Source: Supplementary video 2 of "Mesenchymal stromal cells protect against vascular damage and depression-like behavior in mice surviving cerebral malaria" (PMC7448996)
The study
The authors infect male C57BL/6 mice with Plasmodium berghei ANKA, a model of cerebral malaria, give chloroquine from day 6, add either saline or mesenchymal stromal cells intravenously, and examine brain vessels, blood-brain barrier and behaviour.

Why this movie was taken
It is part of the intravital microscopy of leukocyte-endothelium interactions in cortical vessels, 7 days post-infection. The text cites this video for the control group (mice inoculated with non-parasitized red blood cells); the frames carry no group label, so this rests on the text and file order. An anaesthetised mouse is filmed through a cranial window by epifluorescence with a 20x water immersion objective. Leukocytes are labelled with rhodamine 6G; FITC-dextran was also injected to visualise the vessels. The movie is a single greyscale panel; its channel is not stated, probably rhodamine 6G. The paper scored post-capillary venules. Frame interval is not given. Scale bar 100 µm.

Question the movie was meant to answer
How do labelled leukocytes behave in these brain vessels: do they pass, roll or stay attached, and how does the blood flow?

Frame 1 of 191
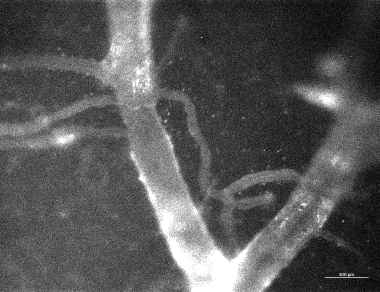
These are vessels on the surface of the mouse cortex, probably veins: two trunks roughly 100 µm wide meet in a Y, and narrower branches of about 20-40 µm connect to them. If they are venous, the small venules collect blood from the capillary beds and the trunks drain it. One still frame cannot show flow direction, so that remains to be tested.

Rhodamine 6G accumulates in the mitochondria of leukocytes, and it can also stain platelets and endothelium. In healthy brain, endothelial cells display few selectins and integrin ligands, so most leukocytes are swept past. Inflammation, as in cerebral malaria, raises these molecules, so leukocytes roll and then arrest, mainly in venules. This probable control should show the resting level of that interaction.

For now the network looks intact, with continuous, well-outlined lumens and surrounding tissue much darker than the vessels, so there is no obvious gross leak. Small bright grains cluster in one trunk near a branch junction and in the other trunk above the Y. They may be leukocytes or platelets at the wall, or stained endothelium; whether they stay put will help separate these. The large bright bodies beside some branches exceed single-leukocyte size, and their identity is unclear.

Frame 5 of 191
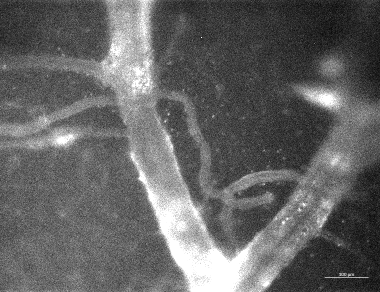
The bright grains in the right trunk are mostly held at or near the vessel wall rather than carried along. Over these frames a row along its inner side and a group near its outer wall keep their places while each grain brightens and fades. Leukocytes or platelets held by adhesion molecules would do this, and so would stained endothelium. The trunk is presumably perfused, but freely flowing cells leave no trace here, so flow direction and speed cannot be read. The whole field also brightens for a moment, which makes every grain look stronger. Darker lengthwise bands nearer the Y suggest streams that have not mixed, as happens where tributaries join a vein; this is only a guess.

In the left trunk, the granular patch at the branch junction and the points along the wall keep their places. In one narrow branch beside that trunk, a body about 7-10 µm across, close to leukocyte size, rests along the branch's outer edge. The specks in the tissue stay put, and there is no sign of new leak.

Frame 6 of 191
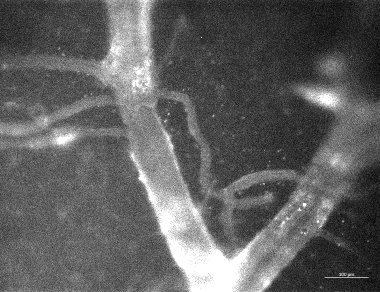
At least some of the bright grains in the right trunk are attached to the vessel wall, or nearly so. Several of them, lined up along the inner side of the vessel, hold their positions over this interval, and they held them through the preceding frames too. Leukocytes held by adhesion molecules would behave this way, but so would attached platelets or patches of stained endothelium, and a very slow roller would not show over one frame. Grains that look stronger now lie at sites already occupied, so they need not be new arrivals; those sites flicker from frame to frame.

In the left trunk the granular patch at the branch junction again stays put. The body at the edge of the narrow branch beside this trunk has not moved either, so it too is held rather than flowing. The diffuse brightness of the lumen nearer the Y looks a little different, but image noise and changing illumination are enough to explain that. Flow direction and speed remain unreadable, and the vessels show no new leak.

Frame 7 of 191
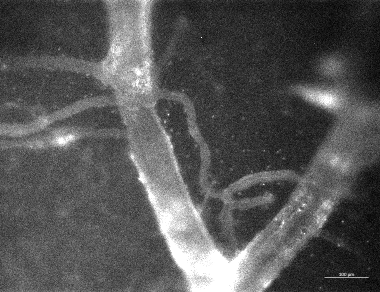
Grains in the right trunk remain held at or near the vessel wall for another frame, and their apparent losses are mostly dimming. The whole field drops in brightness by about a tenth between these two frames, so the fainter look of the strongest grain does not show that a cell has left. The pair near the arching venule's mouth and the row farther toward the Y are still in place, which strengthens the case for attachment, although platelets or stained endothelium still fit as well as leukocytes.

The darker lengthwise bands in this trunk look clearer and would suit blood streams moving side by side without mixing, but they give no direction or speed. The granular patch at the left branch junction stays in place, and small differences among its grains are within the noise of single frames. The body at the narrow branch's edge is unmoved. No rolling cell can be followed across so short an interval, and the vessels show no new leak.

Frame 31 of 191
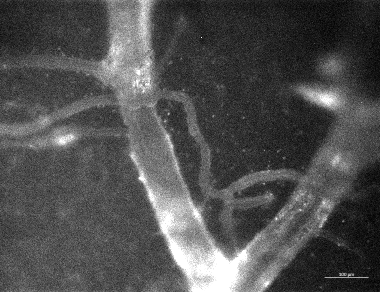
Labelled bodies are letting go of the right trunk's wall and others are taking hold. The bright group along the inner side, held since the start, is gone by about frame 14, and one at the outer wall was lost just after this interval began. Another grain settles on the inner side at about frame 17, brightens and fades again near frame 30. Holding still for a dozen frames and then vanishing is what a briefly arrested leukocyte or platelet would do, and a stained endothelial cell would not. No body is seen leaving along the vessel, so each is probably swept off too fast to catch.

Other grains in the trunk stay at the same points throughout, among them the pair near the arching venule's mouth and a spot on the inner wall. These flicker out of step with one another, so a shared focus shift does not explain them; blood cells passing over tethered bodies could.

The body in the narrow branch and the left trunk's junction patch hold their places. Vessel widths are unchanged and attached bodies do not build up.

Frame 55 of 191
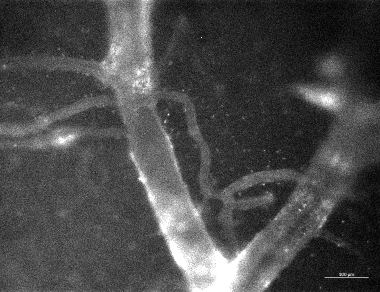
A labelled body is now moving along the edge of the narrow branch beside the left trunk, in a stop-and-go way. It lay still until about frame 33, crept roughly 13 µm, then between frames 53 and 55 jumped about 24 µm and stopped again, each time going away from the trunk. It is 7-10 µm long, which suits a leukocyte. In mouse pial vessels, rolling is defined by repeated intermittent contacts with the endothelium (PMC8818753), and a cell that holds, slips and re-attaches fits that; crawling would fit the slow part. If blood dragged it, this branch carries blood outward, which would be odd for a tributary of a vein, unless the branch only crosses the trunk.

Arrest also turns over elsewhere. One body is held in the left trunk's junction patch from about frame 33 and is still fading at the end, and another sits on the right trunk's inner side for about 20 frames and then goes. The other grains flicker in place. The dark lengthwise bands vary in contrast, vessel calibre is unchanged, and attached bodies are not accumulating.

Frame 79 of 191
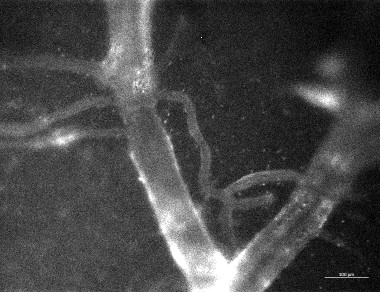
The moving body in the narrow branch stops once more and then leaves. It stays at its new place from frame 55 to about 65, slips further away from the left trunk and is lost by frame 68. Repeated stops joined by short slips are good evidence for a cell interacting with the wall, although its type is unproven.

Other attachments change too. The body held in the left trunk's junction patch is gone just after frame 56, and another takes hold on that trunk's wall a little further along from about frame 76. In the right trunk a grain settles on the inner wall near frame 57 and is still there, while the older ones flicker at fixed points. Flow direction and speed in the trunks remain open.

The small venule arching into this trunk now shows a thin bright line along its length. It could be a stream of plasma or cells blurred by fast flow, but a wall coming into focus would look similar. The descending side branch has also sharpened and looks thinner, so I would not call that constriction. The left trunk's broad bright and dark zones persist, which a standing inflow pattern or wall staining would explain. Neither attached bodies nor leak is building up.

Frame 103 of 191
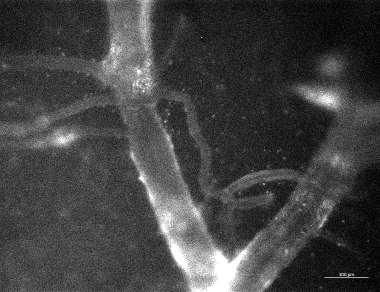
Two bodies that had been held on the right trunk's inner wall let go almost together, at about frames 91-93. One had been in place since the first frames and the other for about 35 frames. So even long holds here can end, which points to attached leukocytes or platelets at those two sites rather than stained endothelium. On the left trunk, the body held above the junction patch also detaches, near frame 98. At about frame 86 a short bright streak lies along the right trunk's outer wall for only a few frames, perhaps a cell caught briefly. Firmer points, such as the pair near the arching venule's mouth, stay and flicker.

The small arching venule now shows lengthwise stripes, with a thin line inside its lumen as well as bright edges. Because several branches meet at its far end, these may be streams running side by side unmixed. The stripes come and go, however, and nearby fine branches blur and sharpen repeatedly, probably as breathing or pulse shifts the focus, so this is weak evidence.

The left trunk's lumen zones, junction patch and wall points hold their places. Attachments turn over without adding up, and no leak appears.

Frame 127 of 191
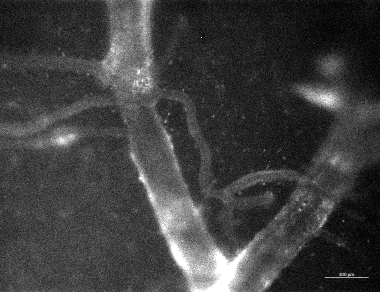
Several bodies are caught along the right trunk's outer side during this interval. One about 7 µm across sits there from about frame 104 to 114. At about frames 109-113 a bright strip 20-40 µm long lies on the wall, its end nearer the Y advancing some 15 µm, and then it vanishes; it is too long for one rounded leukocyte and could be a stretched cell or a row of bodies. A shorter rod appears at frame 120 and by now has crept about 10 µm toward the Y. Creeping at this pace is slow rolling or crawling. If blood drags it, this trunk drains toward the Y, as in converging veins, though a crawling cell need not follow the flow.

Outside the left trunk's lumen another body, about 6-8 µm, appears at frame 113 and moves about 17 µm toward the trunk, slowing as it goes. It may be a leukocyte in the meninges or around the vessel, but a particle settling under the window would look the same.

The trunk's dark lengthwise bands persist. The arching venule's stripes have faded while its width is unchanged, so focus could explain them. The junction patch and wall points hold, with no visible leak.

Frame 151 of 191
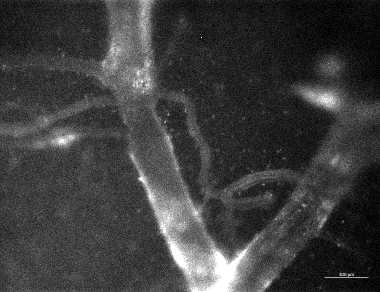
The rod creeping along the right trunk's outer wall lets go by frame 129, having moved about 10 µm toward the Y since it was caught. This trunk therefore lets a labelled body attach, creep and detach within about ten frames. Near frame 148 a smaller body, about 4-5 µm, lodges on the same wall and is still there; its size is closer to a platelet than a leukocyte, though focus limits that reading.

The small branches catch bodies too. One lies along the edge of the short branch near the meeting point from about frame 136 to 145, and a spot rests on the descending branch around frames 141-147. The body outside the left trunk goes on creeping toward it, by about 6 µm, ever more slowly.

The arching venule's stripes have returned together with sharper fine branches, so focus probably explains much of their coming and going. The sharper view also shows a faint strand from the branch meeting point to the left trunk's wall. With the descending branch, which also reaches that trunk, these vessels may form a bridge between the trunks, in which flow could run either way. The junction patch and wall points hold, and no leak is visible.

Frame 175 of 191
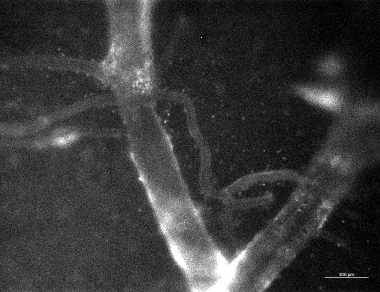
Labelled bodies take hold again on the right trunk's inner side, near where the first group sat. They form a short bright row from about frame 155, persist for some fifteen frames and fade, leaving fewer now. Re-use of the same stretch suggests a patch of endothelium, or a zone of slow flow, that favours capture; a local focus change is less likely because the neighbouring grains do not change in step. The small body on the outer wall stays throughout. No free-flowing cell can be seen between these arrests, so flow speed remains open, and the dark lengthwise bands persist.

The arching venule loses its inner stripe gradually while its width holds. The strand toward the left trunk and the descending branch grow fainter too, so focus probably explains this better than a change in flow, and the bridge between the trunks gains no support.

In the left trunk, a body starts to brighten within the junction patch near frame 170, while the rest of the patch and the wall points hold. The body outside this trunk has almost stopped. A pinpoint inside its lumen is far smaller than a leukocyte and is probably a camera pixel. No leak is visible.

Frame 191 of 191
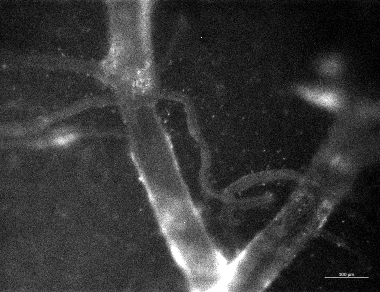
The vessels end the movie with attachments still forming and breaking at a low rate. A row of grains reappears on the right trunk's inner side at about frames 180-187 and has largely faded now, while the small body on the outer wall stays. In the left trunk, the body that brightened within the junction patch is still held. The body outside that trunk has come to rest about 30 µm from its wall. The granular patch on the right trunk's outer wall, the junction patch and the left wall points hold; firm adhesion or stained endothelium would both do this.

The descending branch now comes into sharper focus, and its lumen runs unbroken from the left trunk to the arching venule's base. This restores some support for a bridge between the trunks, though its flow direction is unknown. The branch's thinner look is probably focus, not constriction.

Overall, brief arrests occur, but attached bodies do not build up and no leak appears. That is compatible with a resting endothelium, where low-level rolling is normal. Cell identity, flow direction and speed remain unresolved.

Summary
Cortical surface vessels, possibly veins, are joined by small branches and meet in a Y. Rhodamine 6G labels circulating leukocytes, but platelets and endothelium can take it up too. Resting endothelium usually displays few adhesion molecules, so most leukocytes should be swept past. In mice with this infection, brain ICAM-1 rises nearly tenfold and more leukocytes and platelets adhere in pial venules (PMC3118350).

Most bright grains stay at fixed sites and flicker there. On top of these, small bodies attach for roughly 8-35 frames and let go: on the right trunk's inner side (to about frame 14, then 155-170 and 180-187), on its outer wall (104-114 and 120-128) and on the left trunk (33-56 and 76-98). One right-trunk grain held from the start to about frame 91. In a narrow branch, one leukocyte-sized body rested, crept 13 µm, jumped about 24 µm and was lost by frame 68. On the right trunk's outer wall, a rod crept about 10 µm toward the Y.

The trunks kept their width. Lumens and tissue dimmed almost in parallel, by roughly 35-50%, probably from bleaching, and no clear leak appeared, though a faint one could be missed.

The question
The movie answers this partly. Labelled bodies do stay attached, mostly for tens of frames, then detach; attached material turns over without accumulating. One body moves by stops and slips along a branch and another creeps along a trunk wall, as slow rolling or crawling would. In mouse pial vessels, rolling means repeated intermittent contacts and adhesion means holding for over 20 s (PMC8818753); without a frame interval these limits cannot be applied. Free passage is not seen, probably because flowing cells are too fast or too faint against a bright lumen. Flow speed is unknown. Movement toward the Y in the right trunk hints at drainage that way, but crawling cells need not follow flow. The result is compatible with a quiet control, in which rolling is sparse but not absent (PMC8818753), but cannot establish the group.

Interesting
1. The body in the narrow branch moves away from the left trunk in stops and jumps (frames 33-67). If blood drags it, the branch carries blood outward, so the trunk may not be a vein or the branch may only cross it; a crawling monocyte could ignore flow. Patrolling monocytes crawl on endothelium in healthy vessels, including brain (PMC8485030). Moderate confidence for the movement, low for the cause. Measure red-cell flow by line scan in a CX3CR1-GFP mouse.

2. The lumens outshine the cells here, whereas many vessels in the companion movies have dark lumens with bright leukocytes. FITC-dextran or plasma dye may dominate the image and hide passing cells, and some attached grains are only 4-6 µm, nearer platelet size. Moderate confidence. Image the two dyes separately and co-label CD45 and CD41.

3. A body appears outside the left trunk at frame 113, moves about 27 µm toward it while slowing, and stops about 30 µm from its wall. It could be a meningeal or perivascular leukocyte, or a particle settling under the window. Low confidence. Repeat with a two-photon stack to give its depth, then stain for CD45.

